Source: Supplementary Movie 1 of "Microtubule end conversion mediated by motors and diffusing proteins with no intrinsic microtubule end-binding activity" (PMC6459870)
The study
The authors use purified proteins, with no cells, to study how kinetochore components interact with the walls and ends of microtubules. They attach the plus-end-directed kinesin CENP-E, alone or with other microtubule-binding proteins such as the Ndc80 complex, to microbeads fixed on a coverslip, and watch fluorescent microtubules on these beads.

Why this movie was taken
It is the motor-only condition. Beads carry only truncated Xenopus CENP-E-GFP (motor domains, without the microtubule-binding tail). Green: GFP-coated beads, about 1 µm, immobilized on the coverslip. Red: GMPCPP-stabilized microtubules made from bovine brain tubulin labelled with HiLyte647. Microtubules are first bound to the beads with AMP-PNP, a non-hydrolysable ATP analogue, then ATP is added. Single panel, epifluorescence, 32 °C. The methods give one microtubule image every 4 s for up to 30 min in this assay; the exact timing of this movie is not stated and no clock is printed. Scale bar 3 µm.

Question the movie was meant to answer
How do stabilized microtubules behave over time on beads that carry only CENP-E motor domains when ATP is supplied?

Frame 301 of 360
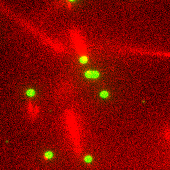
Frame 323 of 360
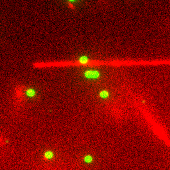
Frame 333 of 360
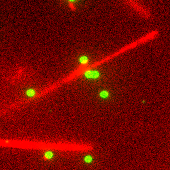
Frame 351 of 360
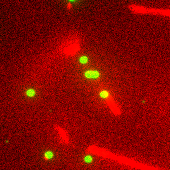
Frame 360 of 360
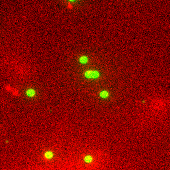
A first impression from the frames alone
Geometry suggests a motor-only bead outside the field held this microtubule by its trailing end for about 25 frames. Seen: the visible tip moves steadily through about frame 257, more slowly to about 298, then barely moves to 323 while the filament swings. Measured from the sheets, the filament lines at frames 308 and 318 intersect about 6 µm outside the field. When both ends can be followed (frames 333-337) the filament is about 25 µm long, and at frames 318-323 about 19 µm lies inside the field, so the trailing end was also about 6 µm outside. Inference: pivot and trailing end coincide within error, as expected for an end-on hold after the wall ran out. This would be a hidden exception to release within a few frames. It would also explain the pause and the sudden start once that hold failed, with central beads taking over.

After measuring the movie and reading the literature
Motor-only bead probably briefly holds microtubule end
One microtubule, pushed slowly past an unseen fixed point outside the picture, stopped when about its whole length had passed, was probably held near its trailing end for about three minutes and then swung free, an occasional brief hold that the authors already report for this motor.

Two tests the claim needs could not be passed. No uncropped field exists to show the bead, and the automatic measurement of filament length failed. What follows concerns one filament.

The plus-end motor CENP-E pushes a microtubule minus end first, so the plus end is the last part to touch the bead. With motor domains alone that end should soon be lost. The first reader argued that one long filament was an exception, held by its trailing end outside the picture.

The pivot is real. Lines fitted in frames 300-324 meet 31-38 px (4.4-5.4 µm) beyond the right edge, and the same point serves in every longer window from frame 184, while the filament was sliding. Something fixed was both moving and holding it. On visible beads the method was right within a few pixels to 26 px.

The tip advanced at 1.0-1.3 px per frame to about frame 262, then slowed. It was still, 172-174 px from the pivot, in frames 303-323, and was already at about 170 px by frames 274-277. Frames 278-294 are too blurred, so the stall lasted 20 frames for certain and perhaps 50 (3.3 min at 4 s). By hand, the released filament is 167-181 px long; automatic lengths were shorter, 166 px at best. With hand lengths the trailing end lies 0.4-0.7 µm beyond the pivot, but anywhere from -1.1 to +2.0 µm is allowed. An end-hold is likely (0.65); a pause on the last stretch of wall is the main rival. At frames 324-325 the pivot was lost and the filament moved on over the upper bead. That bead was not the holder in frames 304-309, when the filament lay about 15 px away.

This is not surprising. The paper reports that 24% of ends on CENP-E-only beads are transiently retained. Its survival curve, based on 23 retained ends, leaves about 18%, some four ends, beyond 2.5 min. Against this, the representative motor-only kymograph in Supplementary Fig. 1c shows detachment with no hold, and one end followed to a visible bead in this movie paused only about 3 frames. A hold of up to 3 min is the uncommon but published tail. 'Hidden exception' fits the movie legend, not the paper.

One detail is not in the paper: this filament moved at 2.1-2.9 µm/min before the hold, while one other in the movie moved at about 11 and the published mean is about 10. Braking by some motors is possible but untested, from one filament that also touched a second bead, which the Methods would exclude.

Verdict: pivot and stall confirmed, end-hold likely but unresolved, phenomenon already reported.

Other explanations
1) Pause on the wall with 1-2 µm of filament beyond the anchor (0.28): allowed by the errors (overhang above 1 µm in 25-36% of draws); the stop at just this length would then be chance. 2) The upper visible bead held the filament alone (0.03): rejected for frames 304-309, when the line passed about 15 px from it and the distance was already constant; it may add to the hold from about frame 315. 3) Anchor not a bead, e.g. glass or another filament (0.03): lengthwise transport past a fixed point argues against it. 4) Different filament before and after release (0.01): the tip is continuous in frames 318-330. Separate from these, dead or rigor motors could cause both slow gliding and hold; untested. The authors find no effect of AMP-PNP preincubation on averages (Supplementary Fig. 3), which does not exclude one bad bead.

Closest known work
PMC6459870 (source, opened) is the nearest: same motor, beads and filaments, with transient end retention on CENP-E-only beads and a minutes-long tail. Left as new: nothing in the end-hold itself; only the pairing of slow gliding and long hold on one motor-only anchor. PMC8905165 (opened, passages): truncated human CENP-E molecules pause and vary in speed (16-389 nm/s) on the wall; no bead or end-hold assay in the passages read. PMC3919686 (Gudimchuk 2013): not in the open collection, not read. PMC3748344 (abstract only): end-on conversion in cells. Searches on pinned trailing ends and end dwell gave nothing closer.

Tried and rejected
Pivot from short windows (303-314, 315-324, 325-331): unconstrained. First in-field control locked on the wrong filament, redone in a check. Automatic filament length failed twice, leaving hand-placed ends. Automatic tip finding in a check failed in crowded frames; a check used instead, with frames 278-294 unusable. A nearly still filament on the top-edge bead (frames 42-133, pivot on that bead within 4 px by the forward fit) may be another hold or a stuck wall attachment; its other end may lie outside the field, so it is not counted.

